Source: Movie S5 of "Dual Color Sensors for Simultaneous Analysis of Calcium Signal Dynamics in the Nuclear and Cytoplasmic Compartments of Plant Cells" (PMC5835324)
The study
The authors build pairs of single-colour calcium sensors (GECOs), one targeted to the nucleus and one to the cytoplasm, and use them in living Medicago truncatula and Arabidopsis thaliana roots exposed to biotic and abiotic stimuli.

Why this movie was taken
It is the salt-stress test in Arabidopsis. A 6-day-old root of a stable transgenic line expressing NRCG-GECO1.2 is filmed in the elongation zone (epidermal cells). Red is R-GECO1.2 in the nucleus and green is G-GECO1.2 in the cytoplasm; each gets brighter when calcium rises. The two channels are recorded through an image splitter on a Nikon fluorescence microscope and overlaid in one panel. NaCl is added to the open chamber to a final 100 mM; a "100 mM NaCl" label is printed in the later part of the movie. The printed clock (min:sec) runs from 05:57 to 08:57, about 3 s per frame. No scale bar is visible in the frames seen.

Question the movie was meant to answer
Does the signal of either sensor change after salt is added, and if so where, when and by how much?

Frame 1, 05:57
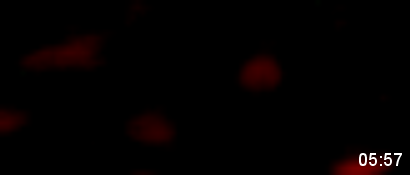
These are epidermal cells of the Arabidopsis root elongation zone, which lengthen as large vacuoles press the cytoplasm into a thin layer around the cell edge and the nucleus. Plant cells normally keep free calcium in both cytoplasm and nucleus near 100 nM by pumping it into the wall, vacuole and ER, so opening channels produces a rapid rise. In other root studies, salt triggers such a rise within seconds to minutes, through both ionic and osmotic stress. Here R-GECO1.2 reports nuclear calcium and G-GECO1.2 cytoplasmic calcium, so 100 mM NaCl will test whether both compartments respond, and in what order. Nuclear calcium could follow the cytoplasm through nuclear pores or be released from the nuclear envelope.

The cells look at rest, with no salt label yet printed. R-GECO1.2 glows faintly in several separate nuclei, some rounded and others drawn out, while G-GECO1.2 is essentially undetectable around them. Both sensors bind calcium with low affinity, so weak signal fits resting levels, but the dark cytoplasm does not mean calcium is absent. The brighter nucleus at the edge of the field probably differs in expression or focus; each nucleus should be compared with its own baseline.

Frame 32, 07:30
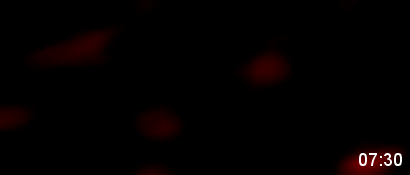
The epidermal cells hold calcium at rest in both compartments through this interval. R-GECO1.2 stays faint in each nucleus and G-GECO1.2 remains undetectable in every frame, so no calcium rise has reached the range these low-affinity sensors report. The steady baseline over about 90 s shows no spontaneous spike in these nuclei, although such spikes occur in growing Arabidopsis roots carrying the same sensor pair (PMC6814746). The only clear dimming, about 10% in the rounded nucleus, comes in the last frame together with a shift of the root, so it fits focus better than a fall in calcium.

The nuclei stay almost still until about 07:09, then creep together in the same direction and shift abruptly at 07:30. This fits the whole root shifting, perhaps as the chamber was disturbed, better than nuclei migrating separately within their cells or steady elongation. Their outlines also change slightly, probably with focus. The edge nucleus shows more of itself because it moved into view, not because its calcium rose. No salt label is printed yet.

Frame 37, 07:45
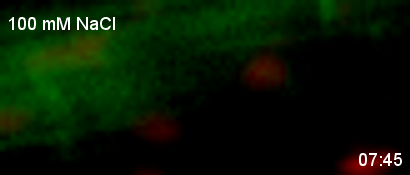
The epidermal cells now respond to salt with a rapid cytoplasmic calcium rise. The NaCl label appears at 07:33, and G-GECO1.2 first shows as a trace around the drawn-out nucleus at 07:39, spreads through that region and along a slanting line beside it by 07:42, and is clear by 07:45. Calcium probably enters through plasma-membrane channels opened by ionic or osmotic stress, with possible vacuolar release; the movie cannot separate these sources.

The response is not synchronous. The first responders light up along much of their length, with a sharp long edge that probably follows a cell border. In the file holding the rounded nucleus, G-GECO1.2 is present only toward the first responding region and fades before reaching that nucleus, so the rise has begun at one end of the file. A trace over the rounded nucleus itself perhaps shows its cytoplasm starting to respond where it is thickest. Uneven salt arrival or a relayed signal could explain the delay.

R-GECO1.2 rises little, if at all, so the cytoplasm detectably leads the nucleus. The G-GECO1.2 over nuclei is probably cytoplasm above or below them, since widefield imaging superimposes these layers.

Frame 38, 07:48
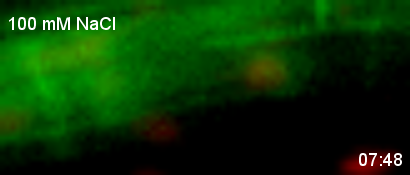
The cytoplasmic calcium rise is both steepening and advancing along the file that holds the rounded nucleus. G-GECO1.2 roughly doubles within 3 s in the cells that responded first, so calcium entry still outpaces removal by the pumps. In the rounded nucleus's file, detectable signal moves about four nuclear widths in the same 3 s and now encloses that nucleus, stronger behind it than ahead. The file's long side forms a sharp border, with only a faint trace beyond it near the region that responded first.

The graded advance suggests a signal moving through this file, although salt arriving progressively along the root would look the same. In other work, local salt treatment sends calcium waves along roots, and these travel more slowly in *tpc1* mutants and are thought to involve ROS-activated calcium entry (PMC10441842).

R-GECO1.2 edges up by about a fifth over the rounded nucleus, but the gain extends past the nuclear outline, so another nucleus or layer may contribute. A faint patch near the drawn-out nucleus could be another nucleus becoming detectable. Both changes are small beside the cytoplasmic rise, so the nuclear response still lags.

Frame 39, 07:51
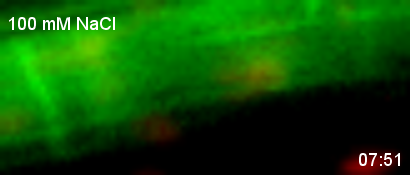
The cytoplasmic calcium rise now runs along the whole visible length of the file holding the rounded nucleus. At 07:48, G-GECO1.2 was barely detectable in the part beyond that nucleus; by 07:51 it fills the band at nearly even strength, slightly brighter over the nucleus. The signal could be spreading through the cytoplasm by calcium-triggered release or influx, or the thin peripheral layer may simply become detectable later than the thick cytoplasm at the nucleus.

The band's long side is still a sharp step down, but the adjoining file has begun to respond. A much weaker G-GECO1.2 signal now lies past the step, strongest toward the region that responded first and absent farther along the root, so this file seems to follow the same order with a delay of a few seconds.

Calcium also keeps climbing in the first responders. A bright slanting line there is probably cytoplasm seen edge-on along an end wall between cells.

R-GECO1.2 now appears around the rounded nucleus as a broader, extended patch, and the drawn-out nucleus looks brighter at the end nearest the wall. This may be nuclear calcium starting to rise, although overlapping nuclei or focus could contribute. The edge nucleus in the dark region is unchanged.

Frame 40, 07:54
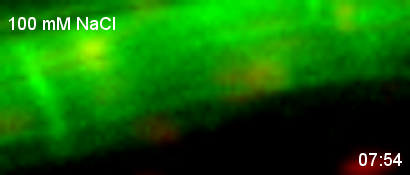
The cytoplasmic calcium rise continues, but its fastest growth has moved along the root. G-GECO1.2 strengthens most in the far cells, including the part of the rounded nucleus's file that was weakest at 07:51, while the region around the slanting end wall changes less. The early cells may be nearing a balance between calcium entry and removal, although a sensor or display limit could also flatten their rise.

Nuclear calcium now appears to be rising in some responding cells. R-GECO1.2 brightens clearly in a nucleus near the slanting wall and in another farther along the root, within cytoplasm that is also brightening. Equally bright cytoplasm nearby gains no matching R-GECO1.2 signal, so spillover from G-GECO1.2 is an unlikely cause, though focus may contribute. The rounded nucleus gains only slightly in this step, so its nuclear response remains uncertain.

The adjoining file strengthens weakly and the signal extends farther along it, past the nucleus that lies just beyond the border, whose R-GECO1.2 does not change. Cells beyond that file remain dark, with the edge nucleus unchanged.

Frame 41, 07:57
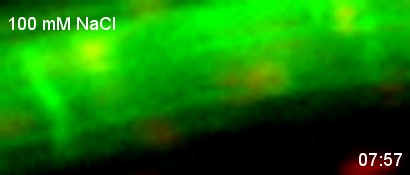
The cytoplasmic calcium rise is still gaining strength and now runs along the adjoining epidermal file as well. G-GECO1.2 brightens again along the strongly responding cells, most clearly in their far part, while the weaker band past the sharp border becomes detectable at its far end too. This band has a level stretch and its own sharp outer edge, which fits a file starting its own weaker response a few seconds late better than blur from its bright neighbour, which should fade smoothly.

Nuclear calcium also appears to keep climbing. R-GECO1.2 strengthens strongly in the far nucleus that brightened by 07:54 and slightly in the nucleus near the slanting wall, which makes a single-frame fluctuation less likely. Another nucleus, barely traceable before, becomes visible near the border where G-GECO1.2 is weak. Its signal is unlikely to be G-GECO1.2 spillover, but focus could contribute, so it does not show that the nucleus leads there. The rounded nucleus changes little, and the nucleus lying in the weak band gains almost nothing, so the nuclear response is uneven between cells. The edge nucleus, in cells that are still dark, is unchanged.

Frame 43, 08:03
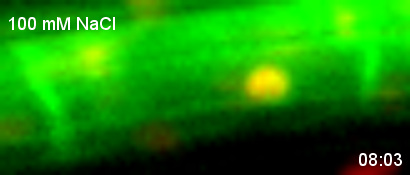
The rounded nucleus now shows a clear calcium rise, settling the earlier doubt about it. Its R-GECO1.2 signal goes from about twice its pre-salt brightness at 07:57 to over three times at 08:00, and reaches the display limit at 08:03. The gain is confined to the nuclear outline, unlike the broader brightening seen before. Equally bright cytoplasm nearby shows no such gain, so G-GECO1.2 spillover is unlikely, and other nuclei do not jump with it, so focus is not enough.

This steep rise comes about 15 s after G-GECO1.2 appeared around the nucleus. Such a lag could come from limited entry through nuclear pores or later release from the nuclear envelope. G-GECO1.2 also brightens over the nucleus, probably in the cytoplasm around it.

Cytoplasmic calcium still rises beside a second end wall farther along the root, while cytoplasm around the rounded nucleus holds and the first responders begin to fade. The nuclei that brightened earlier no longer climb, whereas one on the far side of the first responders still brightens, so nuclear responses are staggered; that nucleus is also moving into view. The adjoining file deepens up to 08:00 and then levels off, well below its neighbour. The nucleus lying in it shows no clear rise.

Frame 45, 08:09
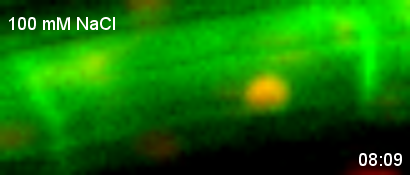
The responding epidermal cells have passed their cytoplasmic calcium peak, and removal now outpaces entry. G-GECO1.2 falls in both frames after 08:03, first and most clearly around the slanting wall where the response began, then along the file and in the far cells that peaked later. Channels are probably closing while Ca²⁺-ATPases and vacuolar Ca²⁺/H⁺ exchangers clear the ion. The second end wall stays bright and looks sharper; thick edge-on cytoplasm or a focus change could explain that.

Nuclear calcium is uneven in its recovery. The rounded nucleus keeps strong R-GECO1.2 while overlying G-GECO1.2 fades, so its calcium outlasts the cytoplasmic peak, consistent with slow exchange or release from its own envelope. A slight loss shows at 08:09, and display saturation could hide more. The earlier nuclei near the slanting wall and farther along dim.

The adjoining file's weak signal also falls by 08:09, so its brief response is recovering together with its neighbour's. All nuclei shift together, so the whole root is moving, which carries the edge nucleus partly out of view.

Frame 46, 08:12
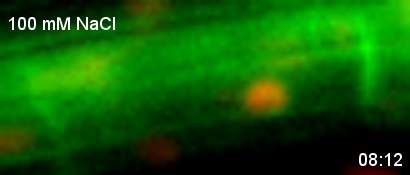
The rounded nucleus is now clearly losing calcium, several seconds after the cytoplasm around it started to recover. Its R-GECO1.2 falls by about a fifth in 3 s, after only a slight loss at 08:09, while G-GECO1.2 over and beside it falls by a larger proportion. The nucleus probably drains through its pores into cytoplasm that pumps are clearing, possibly helped by uptake into its own envelope. An earlier fall could have been hidden by display saturation.

Another nucleus is only now starting its rise. R-GECO1.2 climbs in the nucleus beyond the slanting wall, cut by the end of the field, although G-GECO1.2 around it has been falling. Its position along the root is unchanged, so it is not just coming into view, and the steady nucleus in the adjoining file argues against a general focus change. Its calcium therefore seems to rise while its cytoplasm empties, a longer lag than in the rounded nucleus.

Cytoplasmic calcium keeps falling across the responding cells, and the slanting wall fades strongly. Signal persists around the drawn-out nucleus and at the second end wall, where thicker cytoplasm and a later peak probably both help. The weak signal in the adjoining file is almost gone in places.

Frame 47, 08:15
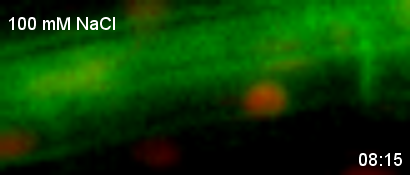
The responding epidermal cells are now clearing cytoplasmic calcium throughout, including at the second end wall, where the rise peaked late. G-GECO1.2 there loses roughly 40% of its signal in 3 s, so its persistence at 08:12 probably reflected later timing and thick edge-on cytoplasm rather than a separate sustained source. The file holding the rounded nucleus empties furthest and is almost dark again along much of its length. With low-affinity sensors, this means calcium has left the reported range, not necessarily that it is fully back at rest.

The rounded nucleus still outlasts its cytoplasm. Its R-GECO1.2 falls by more than a quarter in this step, while the G-GECO1.2 overlapping it drops by about half, which fits calcium draining through the pores more slowly than pumps clear the cytoplasm, or being buffered inside the nucleus; slower calcium release from R-GECO1.2 could add to the lag. Around the drawn-out nucleus, G-GECO1.2 weakens but persists, probably because more cytoplasm lies there.

The nucleus beyond the slanting wall brightens further in R-GECO1.2 while G-GECO1.2 around it halves, which supports a late nuclear rise that continues as its cytoplasm recovers.

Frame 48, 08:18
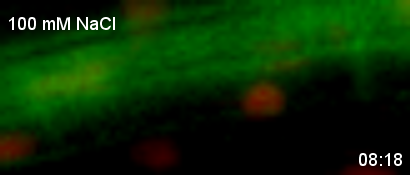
The file holding the rounded nucleus has almost finished its cytoplasmic calcium transient, while the neighbouring cells recover more slowly. G-GECO1.2 is nearly gone along this file, and the second end wall keeps only a trace on this side, so even its thick edge-on cytoplasm is falling out of the sensor's range. The first responders dim too but stay well lit, especially around the drawn-out nucleus, although they began earlier. This file therefore appears to have the shorter response, perhaps through weaker entry or faster pumping; overlapping layers of cytoplasm could also make the others look slower.

The rounded nucleus loses nearly another third of its R-GECO1.2 but still stands out against nearly dark cytoplasm. Its overlapping G-GECO1.2 halves again, supporting the idea that this signal came from surrounding cytoplasm. Nuclear calcium thus probably outlasts the cytoplasmic rise here, though slow sensor unbinding may contribute.

The nucleus beyond the slanting wall stops climbing and holds about one and a half times its brightness before the late rise, with little G-GECO1.2 left around it. It therefore peaks roughly 20 s after its own cytoplasm, and the two nuclei differ in timing as well as strength.

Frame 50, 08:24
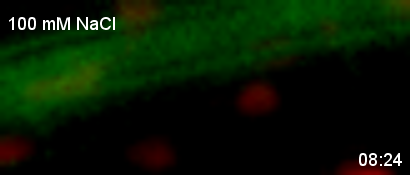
The file holding the rounded nucleus has ended its cytoplasmic calcium transient, roughly 35 to 40 s after G-GECO1.2 first appeared there: its cytoplasm is dark by 08:21, and only a trace at the second end wall lasts to 08:24. The first responders keep clearing calcium more gradually, losing perhaps a third of their G-GECO1.2 over 6 s, with the strongest remnant around the drawn-out nucleus. This sustains the difference in recovery between files, probably because residual entry still offsets part of the pumping there.

The rounded nucleus steadily loses R-GECO1.2 in both frames, with no G-GECO1.2 left over it. Another nucleus in the dark region barely changes, so bleaching or general defocus is unlikely to explain the whole fall. Nuclear calcium is probably draining into already cleared cytoplasm, yet the nucleus remains brighter than its resting level, so its recovery is incomplete.

The edge nucleus re-enters view as the root shifts, so its extra signal is not evidence of a calcium rise.

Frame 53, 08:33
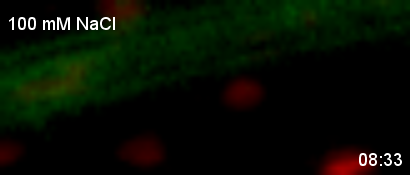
The first responders keep clearing cytoplasmic calcium, slowly and without a second rise. G-GECO1.2 falls by perhaps half over these 9 s, step by step in every frame, but still outlines these cells while the file holding the rounded nucleus stays dark. Such a gradual tail suggests that pumps and vacuolar exchangers are winning against a small residual influx; external salt probably remains, so the cells seem to close or desensitise their entry channels rather than lose the stimulus.

Nuclear calcium is also relaxing. The rounded nucleus dims only slightly further and now approaches the brightness of its neighbour in the dark region, which holds steady, so its fall is slowing near baseline. The thin nuclei along the border of the responding cells fade almost to nothing, though defocus may contribute.

All nuclei drift together along the root, from handling or perhaps osmotic shrinkage. This brings more of the edge nucleus into view, so its stronger signal cannot be read as a calcium rise.

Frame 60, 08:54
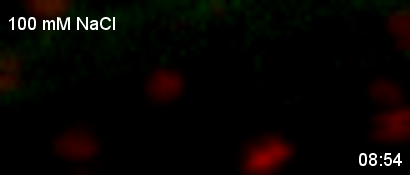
The first responders have now almost finished clearing cytoplasmic calcium. Their G-GECO1.2 falls gradually until only faint speckle remains at 08:54, about 75 s after it first appeared, roughly twice the duration in the file holding the rounded nucleus. With no second rise while salt presumably remains, residual entry is probably now matched or exceeded by pumping. The drawn-out nucleus keeps some R-GECO1.2 as its cytoplasm darkens, but it is leaving the field.

The rounded nucleus has stopped losing signal and holds steady, perhaps slightly brighter through focus, which suggests that its calcium is near a resting plateau. The edge nucleus, fully visible from 08:39, keeps constant R-GECO1.2, supporting a bright baseline from expression or focus. Nuclei newly entering have no earlier reference.

The root moves faster, and not quite rigidly: the rounded nucleus gains on its dark-region neighbour while its spacing from the edge nucleus barely changes. Rolling or local nuclear displacement therefore explains this better than uniform osmotic shortening.

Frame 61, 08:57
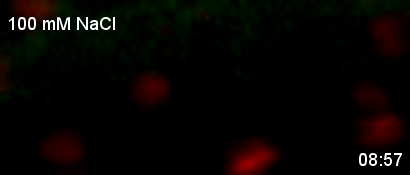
The epidermal cells end the movie near calcium rest in both compartments, with salt presumably still present. Only faint G-GECO1.2 speckle remains over the first responders, and R-GECO1.2 holds steady in the rounded nucleus, its neighbour in the adjoining file and the edge nucleus. The rounded nucleus is within about a tenth of its pre-salt brightness. All nuclei shift together by similar distances, so the whole root is still moving, and this step gives no sign of nuclei migrating within cells.

Over the whole movie, salt evoked one transient rather than a sustained rise or oscillations. Cytoplasmic calcium rose within seconds of the label, spread along the files, and reached the adjoining file later and more weakly; nuclear calcium followed in several of those cells with different delays. In the rounded nucleus it outlasted the cytoplasm, and in the nucleus beyond the slanting wall it rose as the cytoplasm was emptying, probably through slow exchange or local release. The nucleus in the adjoining file and the edge nucleus beyond it showed no clear nuclear rise, though weak G-GECO1.2 expression could hide a cytoplasmic one in the cells that stayed dark. Uncalibrated brightness cannot compare amplitudes between compartments.

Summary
These root epidermal cells keep free calcium low by pumping it into wall, vacuole and ER, so channels opened by ionic or osmotic stress can raise it quickly. From 05:57 to 07:30 both compartments appear at rest. The NaCl label appears at 07:33, and G-GECO1.2 first reports a cytoplasmic rise at 07:39. By 07:51 it has spread along the file holding the rounded nucleus, and it then enters the adjoining file more weakly. R-GECO1.2 shows nuclear rises in some cells by 07:54, and a steep one in the rounded nucleus from 08:00, roughly 15 s after its cytoplasm. Cytoplasmic calcium peaks between about 07:57 and 08:06, depending on the cell, and then falls as removal, probably by pumps and vacuolar exchangers, exceeds entry. The nucleus beyond the slanting wall rises only from about 08:09 and peaks by 08:18, as its cytoplasm empties. The rounded nucleus's file is dark by about 08:21, while the first responders clear gradually until 08:54. The rounded nucleus outlasts its cytoplasm, then settles near its resting level. By 08:57 the cells are near rest, with salt presumably still present.

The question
Both sensors change after salt, so the movie answers the question partly. No G-GECO1.2 signal and no nuclear spike appears before the label. Cytoplasmic G-GECO1.2 rises first (from 07:39) and recovers over about 40 to 75 s, depending on the file. Nuclear R-GECO1.2 rises later in several cells: to at least four times resting brightness in the rounded nucleus (display-limited at 08:03 to 08:06), and by about half in the late nucleus beyond the slanting wall. The adjoining file responds weakly in the cytoplasm without a clear rise in its nucleus, and cells beyond it stay dark. True amplitude is unresolved: resting G-GECO1.2 is undetectable, brightness is uncalibrated and both channels reach the display limit. Cause is also not isolated: without a mock addition, mechanical disturbance remains possible, as the root moved before the label.

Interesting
1. Nuclear calcium lags and outlasts the cytoplasm, by different amounts in different cells. Slow exchange through pores or nuclear-envelope release could cause this. The lag is fairly certain; its cause is not, because the sensors may unbind calcium at different rates. The companion cold-shock movie, with the same sensor pair, shows nuclear signal peaking about 15 s after cytoplasmic signal, so the lag is not special to salt. The same pair reported nucleus-first spikes in growing root tips (PMC6814746), so the sensors do not force this order, and buffering experiments in mature roots suggest the two salt responses are generated independently (PMC5613247). Swapping the sensors between compartments, then testing envelope-channel mutants, would help.

2. The files recover at different rates: the first responders last about twice as long. Hair and non-hair cell files might differ in influx or pumping. I am moderately confident of the difference, since overlapping layers could contribute. Confocal imaging with cell-identity markers and pump mutants could test it.

3. The response drops sharply at one file border and stops beyond the next file, although nuclei there contain sensor. Local thresholds, restricted cell-to-cell signalling or uneven salt arrival could explain this, as could weak cytoplasmic sensor expression or lying out of focus. The step is clear but its meaning uncertain. Uniform perfusion with a tracer, mock additions, an ionophore control and *tpc1* mutants would help.

